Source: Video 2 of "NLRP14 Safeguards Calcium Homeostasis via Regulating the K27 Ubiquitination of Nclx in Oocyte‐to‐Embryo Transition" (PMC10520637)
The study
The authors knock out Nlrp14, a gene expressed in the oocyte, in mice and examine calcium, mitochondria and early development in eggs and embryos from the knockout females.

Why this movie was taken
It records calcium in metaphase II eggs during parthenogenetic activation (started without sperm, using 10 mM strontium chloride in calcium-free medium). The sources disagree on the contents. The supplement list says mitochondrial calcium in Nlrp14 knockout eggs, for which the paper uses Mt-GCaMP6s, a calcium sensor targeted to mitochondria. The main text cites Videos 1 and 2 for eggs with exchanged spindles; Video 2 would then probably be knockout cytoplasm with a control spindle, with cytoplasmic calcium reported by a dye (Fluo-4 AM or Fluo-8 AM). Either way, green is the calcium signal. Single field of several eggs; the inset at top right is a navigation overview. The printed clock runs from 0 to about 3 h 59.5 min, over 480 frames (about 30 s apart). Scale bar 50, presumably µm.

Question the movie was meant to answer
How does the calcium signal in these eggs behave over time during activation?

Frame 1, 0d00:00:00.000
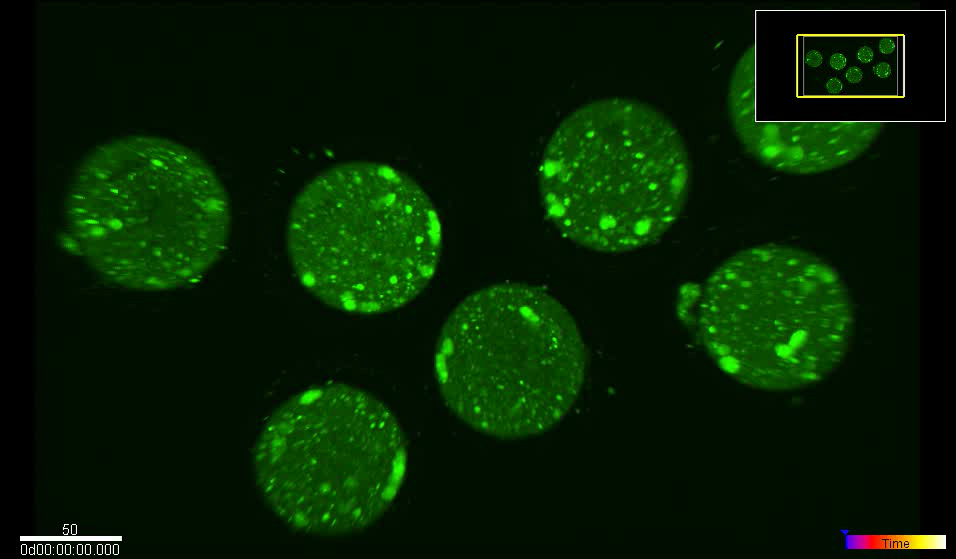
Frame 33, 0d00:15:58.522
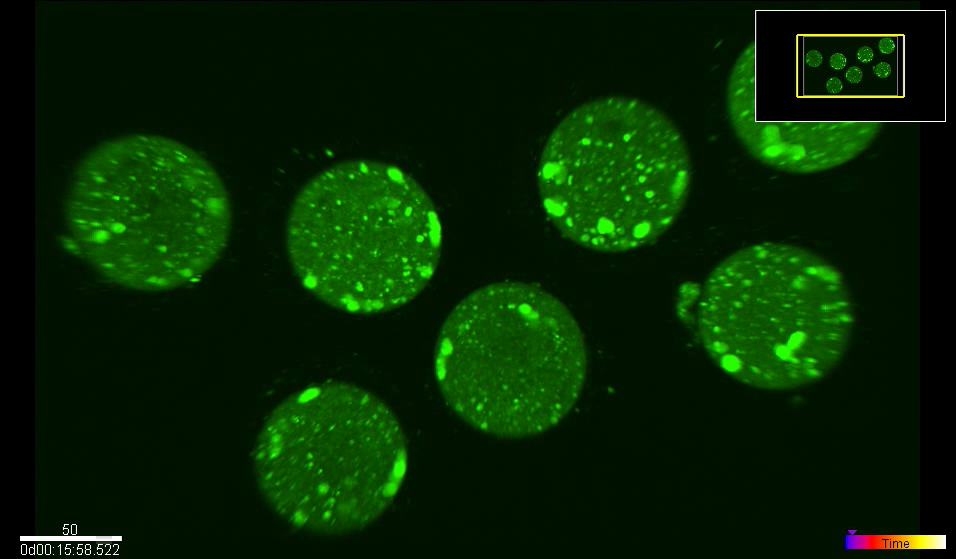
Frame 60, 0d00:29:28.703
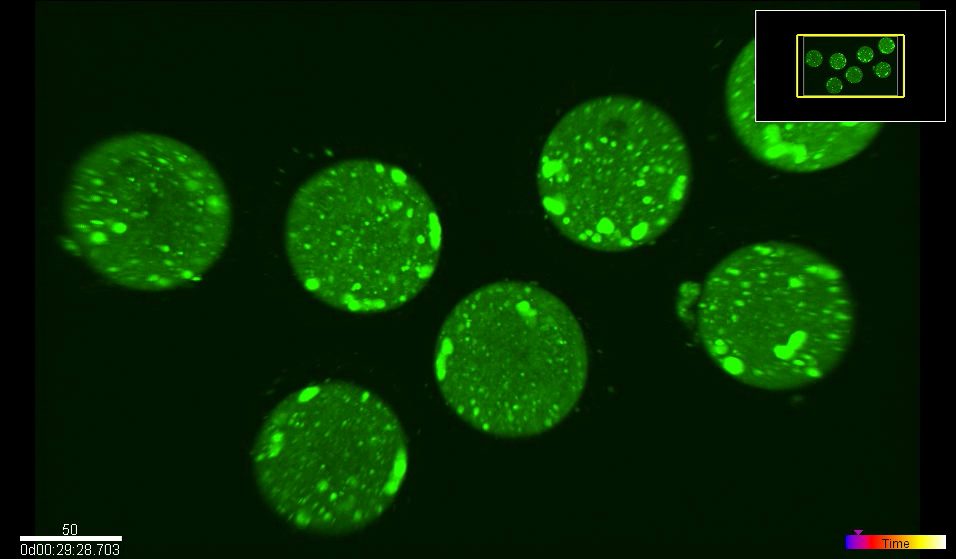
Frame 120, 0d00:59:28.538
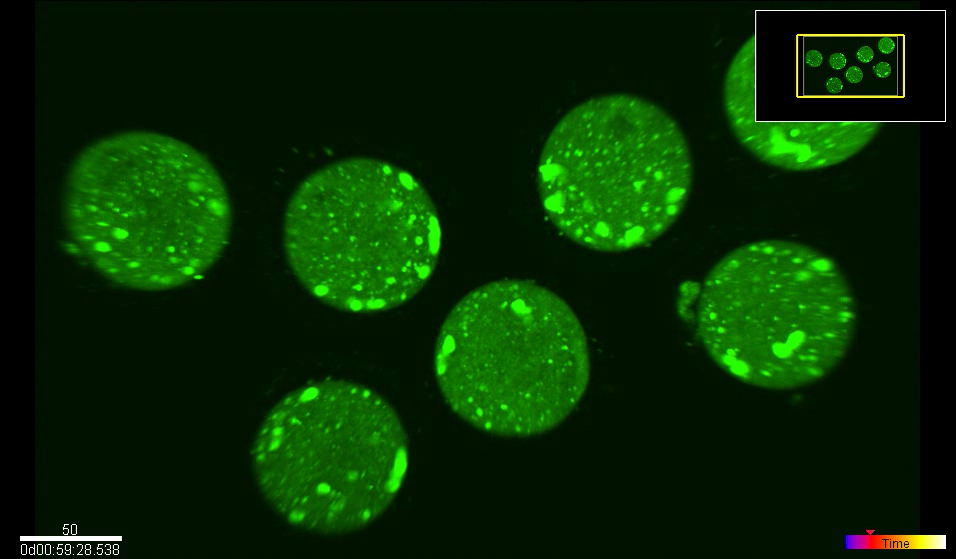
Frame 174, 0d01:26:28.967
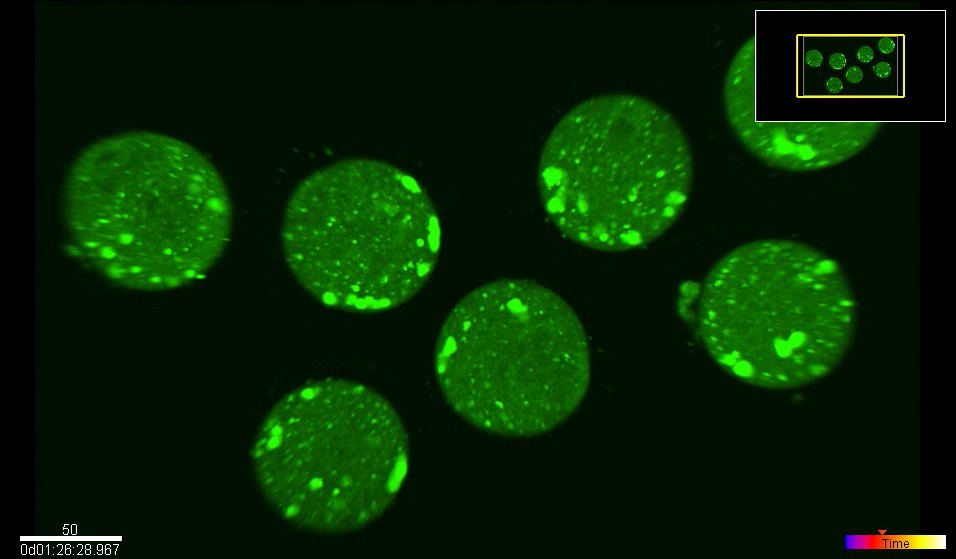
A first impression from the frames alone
One slow, spike-free rise and fall of cytoplasmic signal, absent from the polar body material. Seen: at 30 s sampling no egg spikes. Cytoplasmic signal climbs about 30-70% (nearly double in the exposed part of the partly hidden egg), peaks at 0:48-1:15, and ends at about 60-85% of the start. The polar body material changes by less than 10%, and eggs in the companion control recording only dim beneath their spikes, so neither illumination nor bleaching explains the rise. Inference: strontium or calcium could accumulate through influx and then be pumped out, without regenerative IP3 receptor release. A less interesting alternative is that an AM dye is still being hydrolysed and trapped in living cytoplasm and later leaks; degenerate polar body material might not do this. If it is real calcium, knockout cytoplasm would have an entry and clearance response uncoupled from oscillation.

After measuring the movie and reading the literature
Spike-free calcium-dye hump in Nlrp14-knockout eggs, already plotted
Seven of seven mouse eggs glow slowly brighter for about an hour and then dim without any calcium spikes; the paper already plots this curve for its first two hours, and since six of six spiking control eggs in another movie also show a smaller slow rise and fall, whether the hump is calcium, strontium or dye handling is untested.

Which ion or dye process makes the hump is untested: no recording removes strontium or uses a ratiometric or injected dye. What follows is therefore a confirmed, published observation with an open cause.

Strontium normally makes mouse eggs fire repeated calcium spikes. Here 0 of 7 eggs spikes. In 7 of 7 the cytoplasm brightens slowly, 1.25-1.67 times in six eggs and about twofold in the half-hidden one, peaks at 44-74 min, and ends at 60-83% of the start. The detector recovers every injected 15% spike and finds 9-15 spikes in each of the 4 Video 1 eggs. The single piece of polar body material and the background stay nearly flat.

Figure S5 already plots this hump, for 2 eggs made of knockout cytoplasm and a control spindle, and the text cites Video 2 for it. The movie is therefore most likely the Fluo-4 recording, despite the supplement's label. The figure stops at 120 min. The later fall below the start, in 7 of 7 eggs, is left out; raw fluorescence is not 'consistently high' throughout.

Is the hump special to eggs that do not spike? A smaller form is not. In 6 of 6 spiking control eggs of Video 3 the baseline rises 4-10% in four minutes, is 13-25% higher after a gap in the recording, rises 2-15% more, and then falls to 56-71% of its post-gap level. The gap means the full control rise cannot be measured, and debris brightens across it too. Video 1 eggs mostly decline (3 of 4). The late decay rates in Videos 1 and 2 overlap, so the fall needs no special pump.

Dye entering and being cleaved, then lost or sequestered, could explain these slow changes. The dye was used in the activation system, and a paper with the same protocol states it was in the activation solution. This is inference, at 0.55. Against it, 8 of 8 knockout eggs in Video 4 rise 2.8-4.4-fold, well beyond controls; Video 1 eggs lack a clear rise; and human eggs with dextran dye can show a gradual strontium response. A sustained ion rise remains credible at 0.3: dividing Video 2 by Video 1's baseline gives a plateau, though that borrows another dish's dye kinetics.

The first reader's 'entry and clearance uncoupled from oscillation' is not shown: entry is possible, clearance is not needed. The nearest known result is the source paper itself; what remains is the unplotted tail and a caution about single-wavelength baselines.

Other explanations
1) Authors' reading, sustained high cytoplasmic Ca: for it, 8 of 8 Video 4 knockout eggs rise 2.8-4.4x and step up; dividing the 7 Video 2 eggs by the mean Video 1 baseline gives a rise and then a plateau at 1.9-2.8x. Against: that correction borrows dye kinetics from another dish, and 7 of 7 raw traces end below start. Probability 0.3 as the main cause of the rise.
2) First reader's influx then pump-out, without IP3 receptor release: entry is possible, and no store or IP3 test exists. Against the pump-out half: the fall overlaps Video 1's baseline decay. Probability 0.1.
3) Illumination, focus, scaling, bleaching in Video 2: flat background and polar body material; bleaching cannot cause a rise. Only one reference object, possibly autofluorescent. Probability 0.05.

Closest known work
PMC10520637 (source, text passages and figures opened): same hump in Figure S5; what is left is only the unplotted fall below start after 120 min. 
PMC7429721 (passages opened): same stimulus, microscope model and 2 frames/min, Fluo-4 AM in the activation solution; 10 uM thapsigargin gives a slow [Ca2+]i rise and oocyte death. Drug, not knockout. 
PMC7846092 (passages opened): lowered ATP stops Sr oscillations in mouse eggs; human eggs in Sr without Mg often show a gradual rise without oscillations, with dextran dye, so a slow rise without AM dye is possible and this counts against a pure dye account; different species. 
PMC7770107 (abstract only, not opened): NCLX knockdown and mitochondrial calcium overload in oocytes.

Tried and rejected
My first version said Video 3 controls show 'almost the same envelope' (1.4x up, 0.7x end). Rechecking found a recording gap of about 16 min inside that rise, so the claim is narrowed to a rise within uninterrupted segments in 6 of 6 eggs. Time axes in a check assumed uniform spacing and are wrong for Videos 3 and 4; no timing claim is made from them. Illumination, focus and cytoplasmic saturation rejected as causes. Bright bodies as a dye readout: clipped and inconsistent between eggs. The loading test on polar bodies or debris in Videos 3/4 is inconclusive: debris values are erratic. Seven searches found no Fluo-4 AM loading-and-leak trace in eggs.

